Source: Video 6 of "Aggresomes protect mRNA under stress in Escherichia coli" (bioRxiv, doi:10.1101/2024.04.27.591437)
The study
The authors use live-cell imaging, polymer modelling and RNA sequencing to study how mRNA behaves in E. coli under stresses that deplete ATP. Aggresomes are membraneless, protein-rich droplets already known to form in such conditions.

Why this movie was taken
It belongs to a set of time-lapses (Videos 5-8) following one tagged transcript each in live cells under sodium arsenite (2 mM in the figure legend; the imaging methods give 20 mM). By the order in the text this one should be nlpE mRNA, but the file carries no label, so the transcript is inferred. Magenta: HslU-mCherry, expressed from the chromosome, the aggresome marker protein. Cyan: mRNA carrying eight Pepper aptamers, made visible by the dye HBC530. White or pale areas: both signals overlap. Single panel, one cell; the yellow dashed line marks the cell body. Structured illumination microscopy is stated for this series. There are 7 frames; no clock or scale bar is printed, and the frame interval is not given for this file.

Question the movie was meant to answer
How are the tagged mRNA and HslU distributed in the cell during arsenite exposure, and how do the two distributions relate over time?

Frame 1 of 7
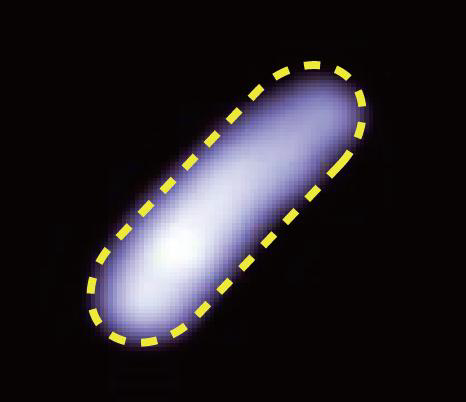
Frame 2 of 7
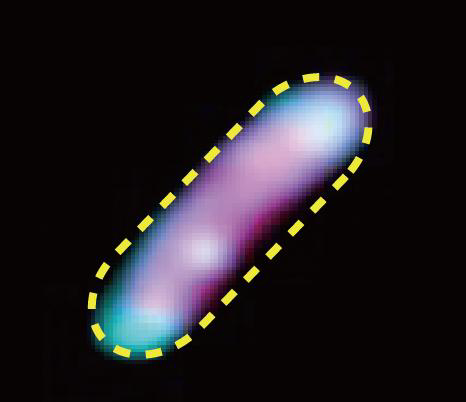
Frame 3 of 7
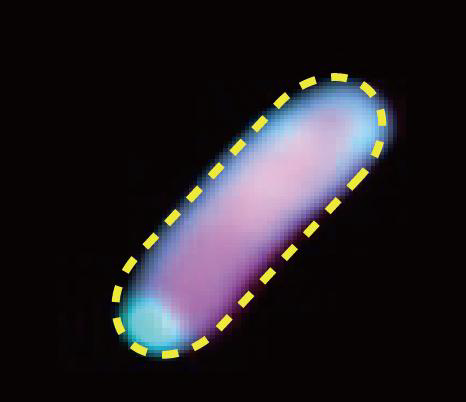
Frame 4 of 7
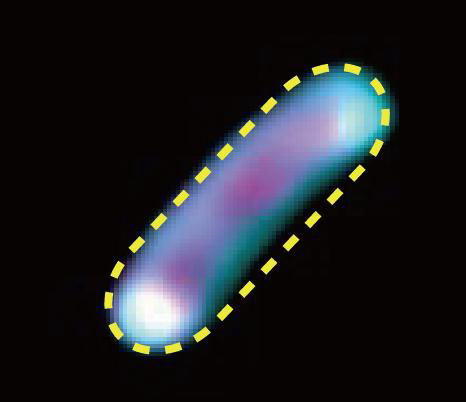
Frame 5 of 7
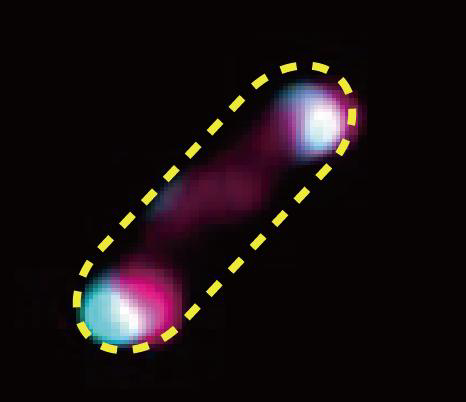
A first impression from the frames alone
An RNA-rich, HslU-poor polar body comes before HslU condensation at the same place. Frames show RNA enriched at this pole in frame 2 and a rounder, HslU-poor RNA body in frame 3. HslU becomes strongly concentrated there only in frame 4. If the order is real, the RNA assembly exists before the marker protein arrives, so RNA or its bound proteins could seed or prime the aggresome (inference). Large RNA-protein complexes could instead reach nucleoid-free space first, with HslU joining independently. HslU may also be a late client, so an aggresome scaffold could already be present in frame 3 without being visible.

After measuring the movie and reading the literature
Tagged mRNA gathers at poles before HslU
In 3 of 4 filmed stressed E. coli cells, tagged messenger RNA gathers at the cell ends before the marker protein HslU visibly condenses, and in 2 of the 4 HslU then condenses mainly at that same end, but nothing here tests whether RNA starts the droplet.

Whether RNA starts the aggresome cannot be tested with these movies: none has a DNA stain, a second aggresome protein or an RNA-depleted control, and raw intensities are not available. What can be checked is the visible order.

Aggresomes form when ATP falls, and HslU is the usual marker. In this cell, RNA at the lower pole goes from 0.84 of mid-cell to 1.42, 1.18 and 1.95 in frames 1-4. HslU goes 0.87, 0.36, 0.43, 1.85. At the upper pole RNA is also high from frame 2 (1.52), and HslU rises only in frame 5 (1.85). Figure 2b shows the same cell in separate channels: no polar HslU spot at 10-20 min, one at 30 min.

Several results narrow the claim. A second unmixing gives HslU only 0.81 in the near-white pole of frame 4. The frame-3 RNA body is a modest cap in a cell still full of RNA. "HslU-poor" is exaggerated: the separate panel shows HslU reaching that pole, while the merge shows almost pure cyan. Brightness appears rescaled per frame, and channel centres differ by a few pixels.

Across movies, RNA becomes polar before HslU visibly condenses in 3 of 4 cells, and the main HslU body forms at that pole in 2 of 4. The nuoJ cell is strongest: RNA is one polar body at 20 min while HslU is diffuse, and HslU joins at 30 min. The mukF cell has RNA first, but its main HslU body forms at the pole with less RNA. The glpK cell shows no lead, though clipping blurs its measurement. One cell per transcript cannot show a transcript effect.

My leading reading, held at about 0.45, is that RNA and HslU reach polar DNA-free space by partly independent routes. One Hoechst-stained cell and known polysome behaviour fit it. Three transcripts that stay diffuse under arsenite count against it. Seeding by RNA (0.2), an unseen scaffold (0.15) and display artefact (0.15) remain.

The paper prints the order in Fig. 2a, b and d but describes colocalisation, counts RNA foci alone, and models droplets without needing RNA. A review calls HslU an early entrant and leaves RNA's nucleating role open. The useful test is to score first RNA and first HslU foci pole by pole in many raw movies at fixed contrast, with a DNA stain, an independent aggresome protein, and transcription blocked beforehand.

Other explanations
A. RNA or its bound proteins seed the aggresome and HslU arrives later. About 0.2. For: same-pole order in 2 of 4 cells (Videos 5, 6) and at both poles of Video 6. Against: no lead in Video 7; main HslU at the opposite pole in Video 8; the authors' model makes droplets without RNA influence. Needed test: remove RNA (for example rifampicin beforehand) and score aggresomes. Not runnable here; the drug screen shows foci still present, but gives no order and no measure of RNA depletion.

B. A protein scaffold is already present; RNA enters first and HslU is a slow client. About 0.15; not separable from the best explanation. For: HslU is the only protein marker. Against: a review treats HslU as an early responder. Needed test: an independent aggresome protein. Not in these movies.

C. Display or acquisition artefact makes the order itself. About 0.15. For: per-frame contrast, merge that does not match its own panels, channel offset. These certainly exaggerate the HslU-poor look. Against: in Fig. 2a's separate panels RNA is one polar body at 20 min while HslU fills the cell. Needed test: raw stacks at fixed contrast. Not available.

Remaining about 0.05: other causes.

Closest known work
Nearest: the source preprint 10.1101/2024.04.27.591437 (opened, long passages): same cell; order visible in Fig. 2, not stated. What is left as new is only the explicit pole-by-pole reading of the order and its inconsistency between 4 cells.

PMC13386906 (opened, passages; review): places HslU as an early entrant that "helps nucleate condensates" and asks what role RNA has in nucleation. Same system; opposite implied order; question left open.

PMC6642089 (opened, passages): intracellular RNA seeds artificial condensates in human cells. Same idea, tested with an RNA-binding scaffold; different organism and condensate.

PMC12187137 (opened, passages): E. coli polysomes gather in DNA-free regions including poles; plasmid expression makes ectopic accumulations. Same geometry; growing cells, no arsenite or HslU.

PMC5966378 and PMC3636022 (abstracts only): nucleoid exclusion or crowding places protein complexes or aggregates in E. coli; proteins, not mRNA.

PMC13193609 (abstract only): polyphosphate scaffolds Hfq before RNA-protein condensates in E. coli; different condensate and scaffold.

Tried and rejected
Saturation hiding HslU under RNA: rejected for frames 2-3 of the main movie (0% clipped), but it limits frame 4 and Video 7. Unmixing choice: linear with three coefficients, and an empirical cyan curve; early HslU values agree (0.36/0.37 and 0.43/0.41), white areas do not. In Video 7 frame 2 the two methods give HslU of 2.11 and 1.12 (upper pole), 1.18 and 0.23 (lower), with 16-21% clipped, so its "no lead" rests mainly on Fig. 2c's separate panel and the frames by eye. Pure channel shift: can distort the frame-2 rim but does not explain Video 5 frame 3. Positive control: frames 5-7 show that the measure detects visible HslU condensation. Very large late pole/mid ratios reflect near-zero backgrounds and were not used as amounts. Figure panels were judged by eye, not measured.

